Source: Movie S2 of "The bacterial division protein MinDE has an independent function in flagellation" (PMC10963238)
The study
The authors ask whether the Min system (MinC, MinD, MinE), known for guiding placement of the division ring at midcell in Escherichia coli, has any part in motility and flagella. They compare wild-type MG1655, a min deletion strain (JS964), and the deletion strain carrying a minCDE plasmid.

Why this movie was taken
It is one of three live-cell motility movies, one per strain. The caption gives only "Movie S2"; from the order in the text it is most likely the min deletion strain without the plasmid, but no label in the frames confirms this. Cells were grown in LB at 37 °C, given 1 mM IPTG for 2 h with gentle shaking, and 2 µl was placed on a glass slide and filmed with a 50× water immersion lens. Single greyscale panel of transmitted-light appearance; no fluorescent marker is described, and flagella are not labelled. The printed clock runs from 0 to 9 min 25.8 s; the frame interval is not stated. Scale bar 5 µm.

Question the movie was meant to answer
Do cells of this strain move under these conditions, and if so, how and how much?

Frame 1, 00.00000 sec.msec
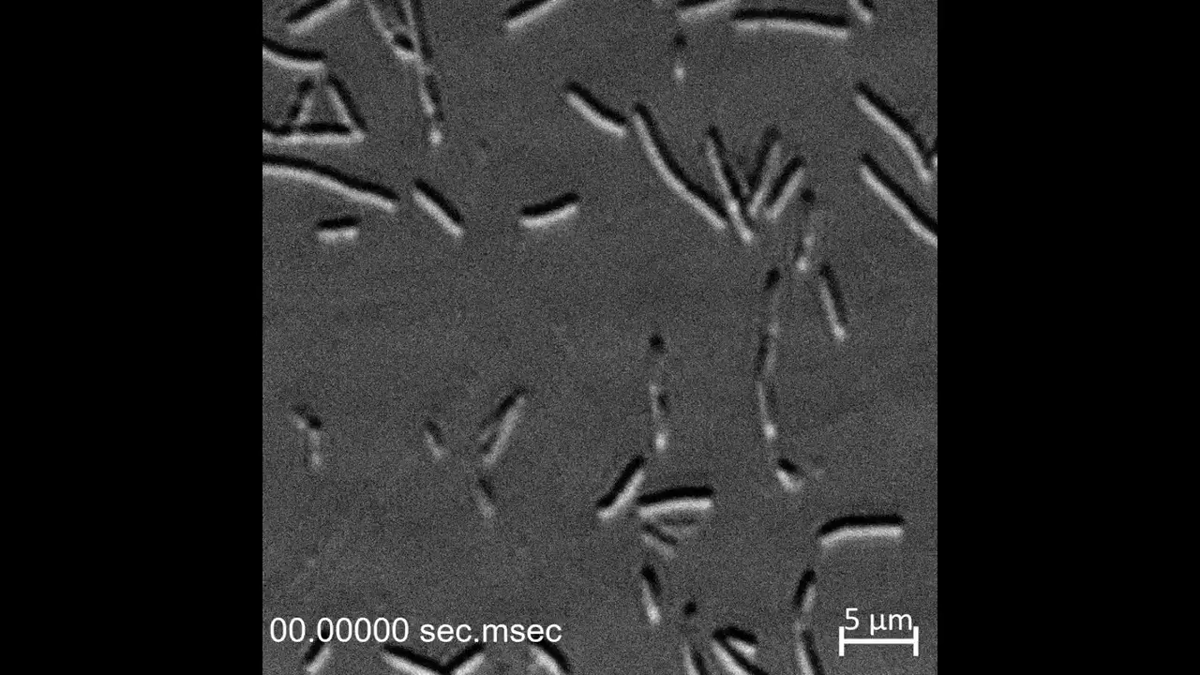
These are *Escherichia coli* cells, rods that normally swim by rotating several helical flagella. Ion-driven motors in the envelope turn the filaments: counterclockwise rotation bundles them and drives a run, while clockwise rotation of one or more loosens the bundle and the cell tumbles. MinD, with ATP bound, recruits the division inhibitor MinC to the membrane, and MinE releases MinD, so the inhibitor sweeps from pole to pole and the FtsZ ring is restricted to midcell. Without Min, division can also occur near poles, yielding DNA-free minicells [PMC3856364] and leaving other cells overlong. The movie asks whether cells of this strain, probably the min deletion, still move.

The population is uneven in length: some rods measure about 2–3 µm, while others reach 7–10 µm without an obvious constriction. That spread fits misplaced division. The study's other two movies hold only rods up to about 4 µm, which makes the min deletion the likely strain here; the very short bodies could be minicells or tilted cells. Rods lying along the shading direction lose their side contrast, so their faintness need not mean lysis or depth. Several cells touch at their ends or sides, perhaps as sisters or by settling together. Many lie flat and sharp, probably near the glass. Flagella are not visible. The faint paired outlines in the open area may each be one cell caught at two places during capture, a first hint of movement, but one frame leaves motility open.

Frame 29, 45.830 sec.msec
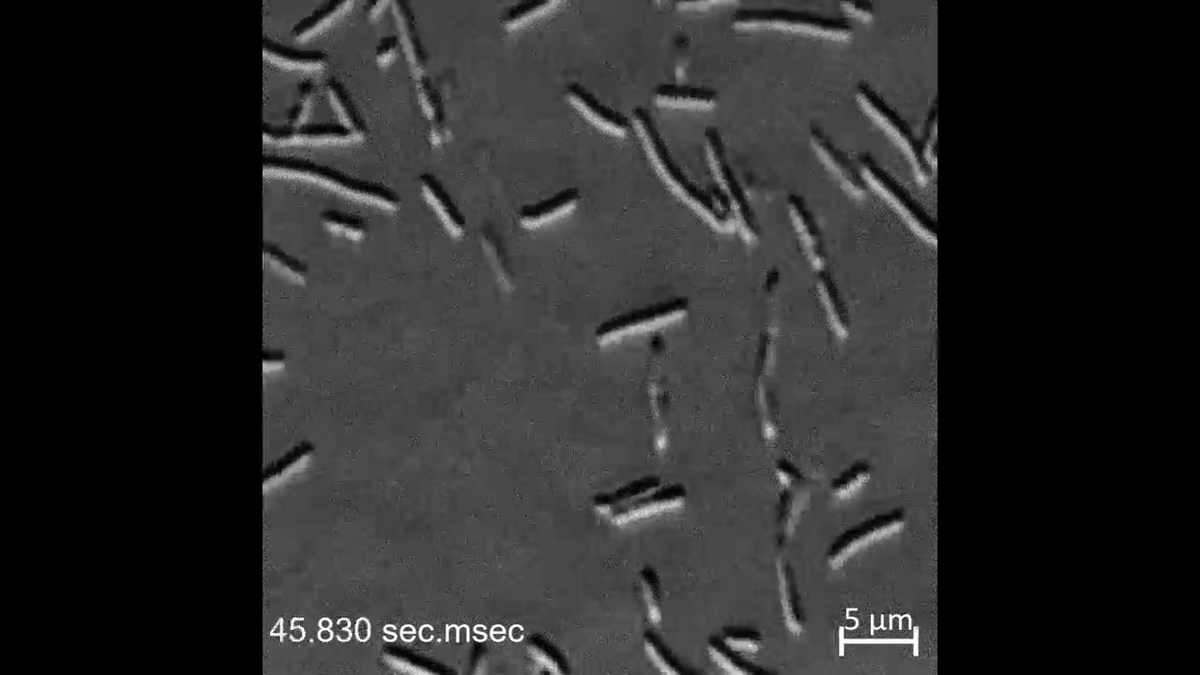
The population splits into moving cells and cells held in place. Many rods, including most of the longest, keep their position and angle for 46 s, probably because they adhere to the glass. Neighbours in the same liquid leave, arrive or turn, so uniform flow or stage drift cannot explain the motion. The faint group in the open area is gone within 2 s, and two rods turn and leave the fan-shaped cluster by about 20 s. A roughly 6 µm rod enters the clearing at 24 s, probably advances about 5 µm along its own axis by 26 s, then stays with only a slight tilt. That is a swim ending in attachment, since diffusion would usually carry such a rod only about a micrometre in 2 s. A long curved cell shifts several micrometres and reorients, so length alone does not prevent movement.

Short rods turn on the spot, which could reflect partial attachment, weak flagellar torque or Brownian rotation. Other departures and arrivals are probably swimming too: *E. coli* typically swims at about 20 µm/s and could cross this field between frames. In the lower pair, one cell swings round and its neighbour slides alongside, arguing against joined sisters.

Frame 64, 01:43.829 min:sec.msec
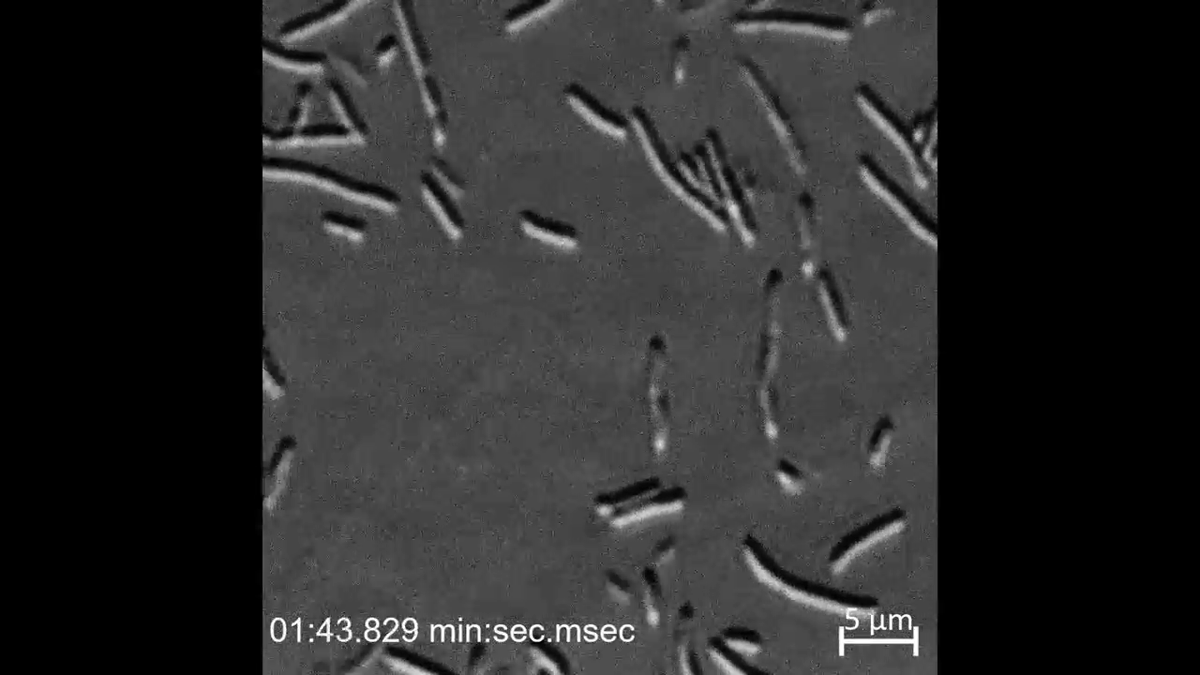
The cells are switching between a held state and a free one, so attachment to the glass is at least partly reversible. The 6 µm rod that had settled in the clearing has left its place by 56 s; a blurred rod just beside it, perhaps the same cell, is gone by 62 s. Other rods appear only briefly, often as faint twin outlines, as expected if one moving cell is recorded twice within a frame; new ones lodge beside the long curved cell and, from about 1:37, between the long cells of the fan-shaped cluster. Such quick departures favour swimming.

The roughly 10 µm bent cell keeps its curvature as it turns, so the body rotates rigidly instead of flexing. It holds nearly still until 1:14, then swings about 45° in one 2 s step. It rests again until about 1:26, levels by about 30° over the next 4 s, flips steep at 1:34 and is level again at 1:36. Brownian rotation of so long a rod should usually be only about 10° in 2 s, so intermittent flagellar torque is likely, though contact could contribute.

A short rod pivots about one end, as a tethered cell would; here diffusion could suffice. The triangle and the lower pair remain fixed.

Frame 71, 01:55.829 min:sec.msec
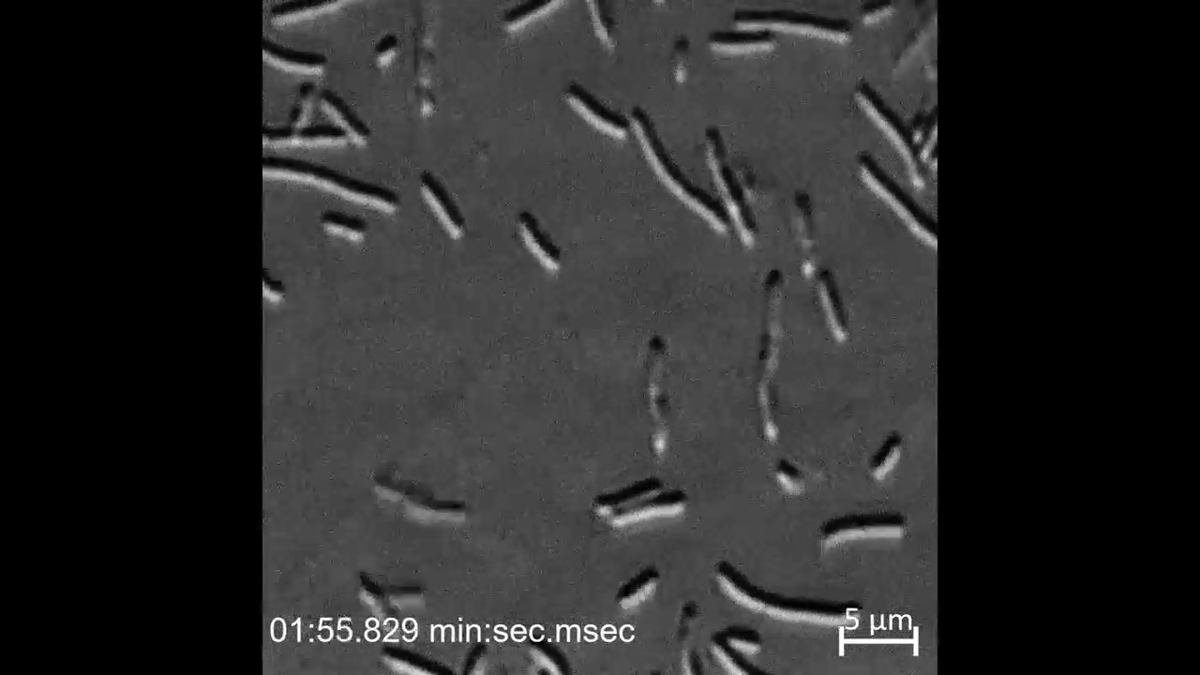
Release from the glass and pivoting on it are both visible here, so attachment often fails outright or holds only one pole. The short rods wedged between the two longer cells of the fan-shaped cluster leave nearly together between about 1:48 and 1:50, while the long cells flanking them stay. Their exit within seconds fits swimming, perhaps after a mutual disturbance, but no track confirms it.

The roughly 5 µm curved rod at lower right keeps its far pole in place and swings: it barely moves from 1:48 to 1:54, then turns about 40° within 2 s. Brownian rotation of a pole-anchored rod this long should usually be smaller, which favours a burst of flagellar torque. A rod in the clearing likewise pivots about one pole. The nearby short rod turns repeatedly, where diffusion could suffice. The 10 µm bent cell slides about 2 µm and rocks without straightening, whereas the lower pair stays fixed.

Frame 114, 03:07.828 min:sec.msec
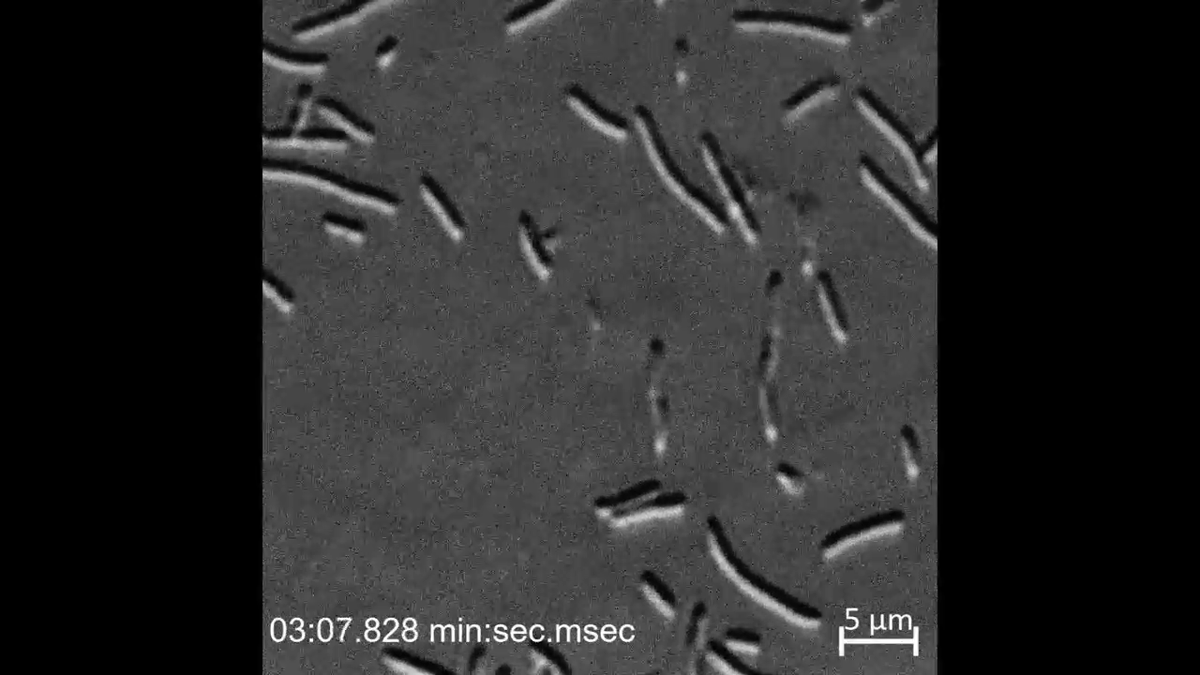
Cells held at one pole keep swinging within a limited arc instead of turning full circles. The roughly 5 µm curved rod stays tilted until 2:20, drops through level to tilt the other way by 2:22, about 50° in one 2 s step, settles level from 2:27 to 2:52 and then tilts again, always about the same pole. The rod in the clearing swings about 60° and returns twice. A cell tethered by one free flagellum usually makes full turns, so these bodies are probably held by an adhesive patch that gives only so far. Long stillness broken by sudden large swings is not what thermal buffeting alone would give; bursts of flagellar torque, or sudden slips of the patch, fit better. The 10 µm bent cell also turns, falls back and turns again with its curvature kept.

Exchange with the liquid continues. A rod beside a long cell at the upper edge is gone by 2:14. A rod of about 4 µm wanders across the clearing from 1:56, turning as it goes, and a rod lodges against the lower pair at about 2:12, probably the same cell, staying near it until about 2:40. Visiting rods last a frame or two, which suits swimming. Most long cells stay held; one arm of the triangle shifts slightly.

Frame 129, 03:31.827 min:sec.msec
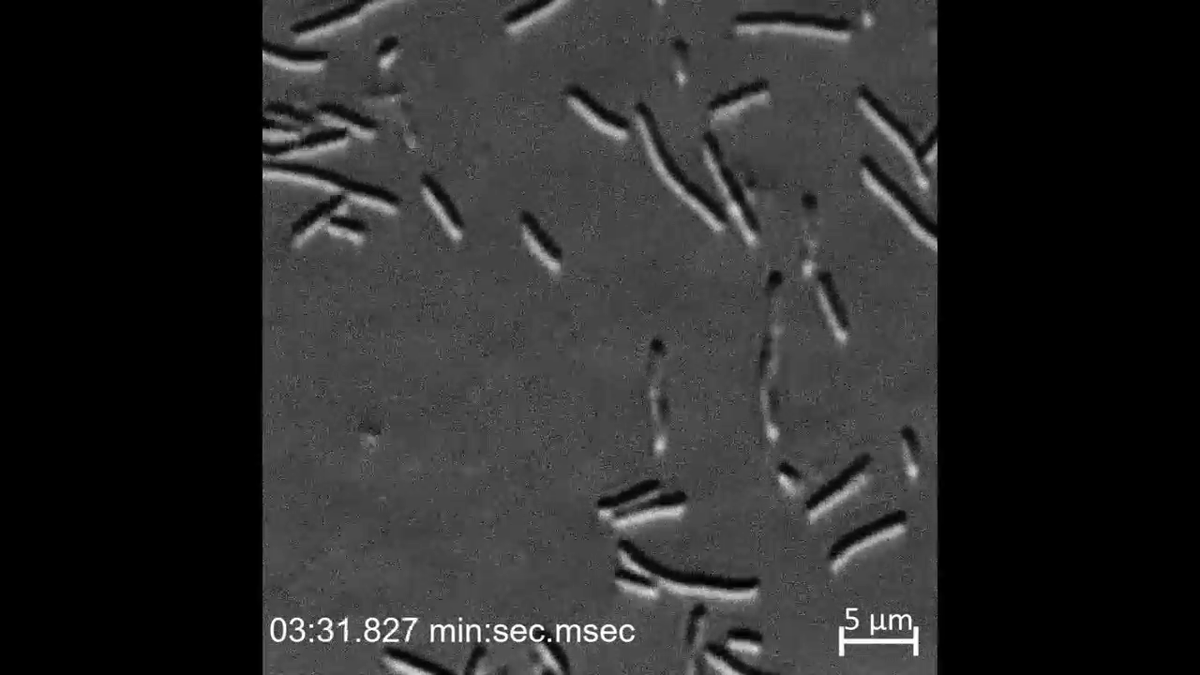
The 10 µm bent cell is moving along the glass in steps, so even this overlong body is not permanently anchored. It barely moves until about 3:18, then slides about 3 µm, mostly along its own axis, in one 2 s step until its leading pole reaches the lower pair. It creeps little more until 3:28, then turns about 30° with its curvature intact and slips past the pair by 3:30, covering roughly 5 µm in all. The pair stays fixed, so drift is not carrying it. Diffusion would usually carry so long a rod only about a micrometre in 2 s, so a brief flagellar push is the likelier cause of the first step, though release of strained adhesion could contribute.

A roughly 5 µm rod, newly arrived near the curved rod by 3:30, also suggests propulsion: if it is the same cell, it advances about 3 µm, mostly along its own axis, in 2 s, more than diffusion would usually give. Rods keep lodging and leaving. The triangle finally breaks up between 3:24 and 3:30 as its base tilts and its upright arm leaves or reorients, so lasting attachment can also fail.

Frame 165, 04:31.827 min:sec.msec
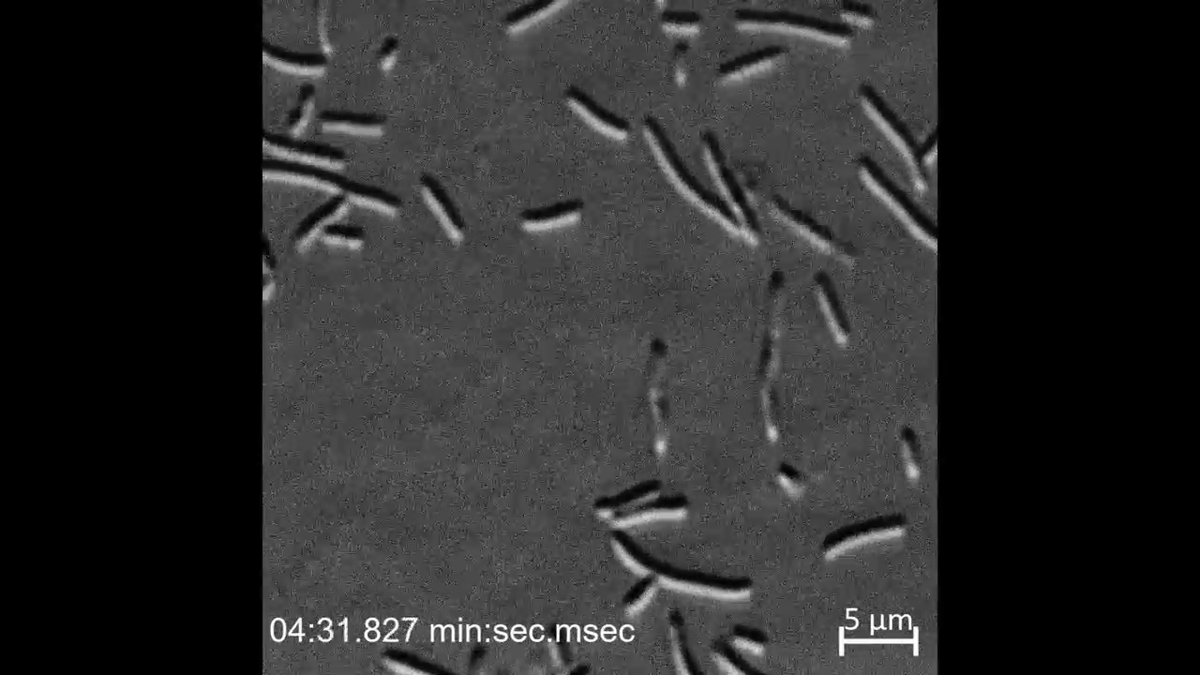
The system stays split between held and mobile cells, and motion along the glass is not sustained. The 10 µm bent cell that had slid past the lower pair now stays beside it, rocking and ending within about a micrometre of its starting point. Fresh adhesion, or the pair blocking its way, could hold it, so its thrust is at best intermittent.

Another roughly 10 µm cell in the fan-shaped cluster, long held, slides about 3 µm, mostly along its axis, in one 2 s step at about 4:21, then drifts mostly back by 4:31. Brief propulsion is likely for the fast step; the slow return suits a yielding attachment.

The curved rod keeps swinging about its far pole without a full turn. The clearing rod holds its angle until 3:56 while other rods visit, swings level by 4:02, falls back to steep by 4:08, then swings through about 80° by 4:12 to tilt the other way and holds there. Repeated swings in both directions again suggest a yielding anchor. The 5 µm rod that had advanced near the curved rod has left its place by 3:34. Visitors still pass through, consistent with some cells swimming.

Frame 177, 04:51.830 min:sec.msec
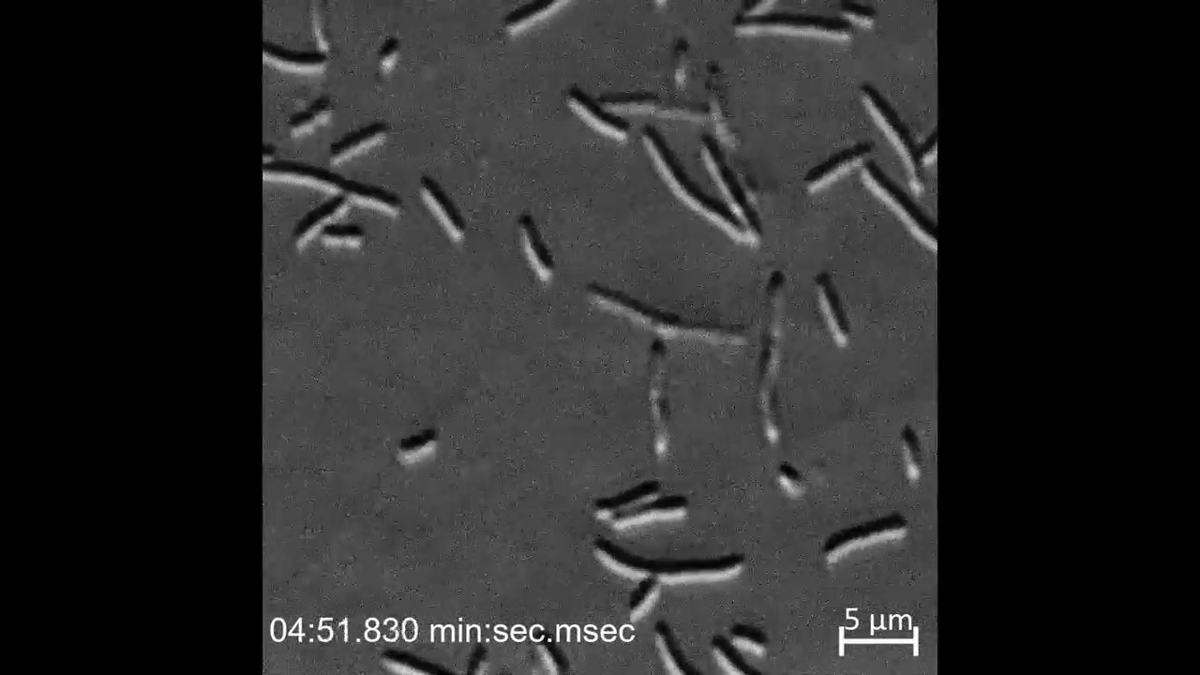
Swimmers are crossing the clearing fast enough to be caught twice within one frame. The faint, kinked outline about 11 µm long at 4:51 is probably not an overlong cell: it consists of two half-contrast outlines of about 6 µm that overlap in the middle, where contrast rises, and 2 s later a single rod of about 6 µm lies there. One rod recorded at two places along its path would give this, moving about 5 µm within the frame and far outpacing diffusion, so swimming is the likely cause. A second long, faint outline beside the fan-shaped cluster in the same frame looks similar.

A long-held rod at the left edge loosens by 4:45 and is gone by 4:49, as its neighbour tilts, probably through contact. The clearing rod holds still until 4:49, then pivots roughly 75° about one pole within 2 s, suggesting torque or a push from a passing cell. The curved rod swings and returns, while the bent cell turns slightly by 4:41, then stays put.

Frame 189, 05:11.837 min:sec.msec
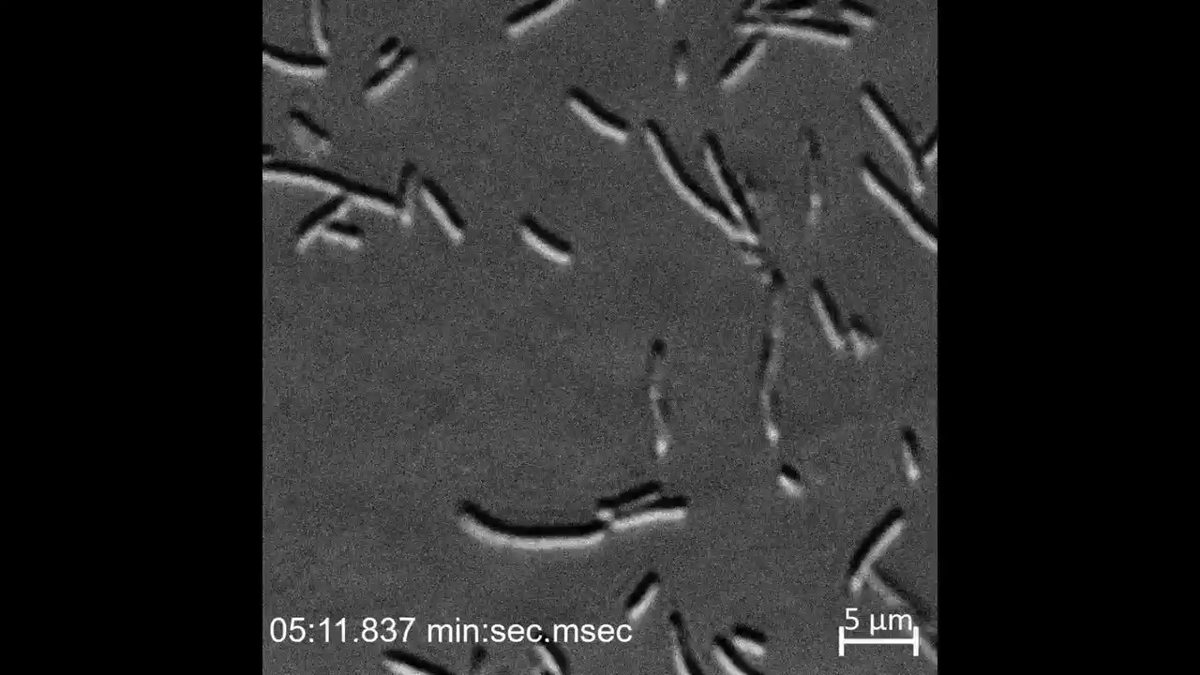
The roughly 10 µm bent cell makes the clearest case yet for propulsion of an overlong body. It inches along until about 5:01, then shoots forward about 5 µm in one 2 s step and swings its leading pole round; within that frame it appears as two outlines, so it is still moving during capture. It then slows and rests with its trailing pole against the fixed lower pair by 5:12. It covers about 9 µm, mostly along its own axis, with its bend kept. Diffusion would usually carry so long a rod only about a micrometre in 2 s, so flagellar thrust on a loosened cell is the likely cause. At least 2.5 µm/s is below the 11 µm/s or so of freely swimming 10 µm *E. coli* cells [PMC5435708], perhaps because of drag from the glass. Local flow is less likely, though adherent neighbours cannot exclude it.

The curved rod swings about 40° between 5:01 and 5:05, still pinned at its far pole, and stays steep. The isolated short rod in the clearing turns again by 4:55 and has left by 4:59. A rod of about 6 µm near the track of the earlier doubled swimmer lies still enough to be sharp at 4:53, is turning at 4:55 and is gone by 4:57.

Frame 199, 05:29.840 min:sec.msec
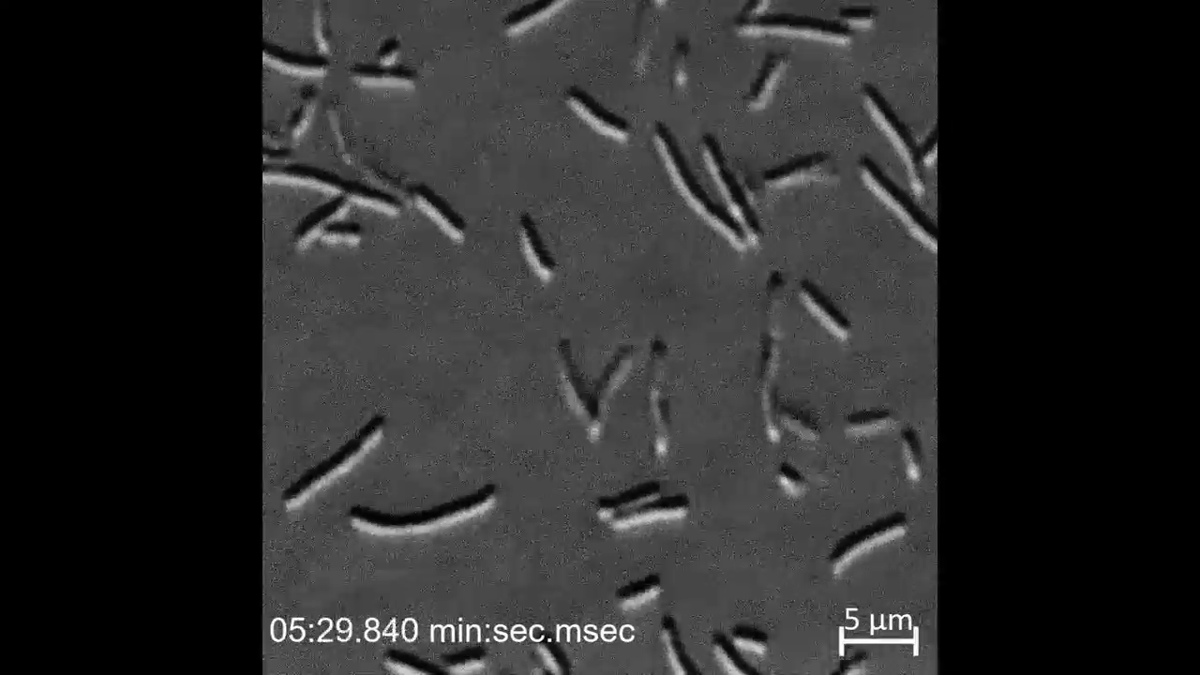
The roughly 10 µm bent cell is moving in bursts separated by pauses, which strengthens the case that flagella propel it. It clears the fixed lower pair and covers about 4 µm by 5:15, continuing in the same direction as before. It turns by 5:17, holds still until 5:19, then advances about 3 µm more by 5:23. Local flow should not start and stop for one cell, so intermittent thrust or intermittent release from the glass fits better. Its swing of nearly 50° by 5:25 is harder to assign: a blurred rod touches its side at 5:23, so a collision could have turned it. The body stays rigid and shifts little after that.

A second long cell, about 8–9 µm, appears sharp beside it between 5:25 and 5:29, probably a swimmer that has just settled. The curved rod goes level by 5:15 and steep again by 5:19, still pinned at its far pole. A faint V in the clearing at 5:29 has two half-contrast arms of equal length, so it is more likely one rod caught at two angles as it pivots than two rods touching.

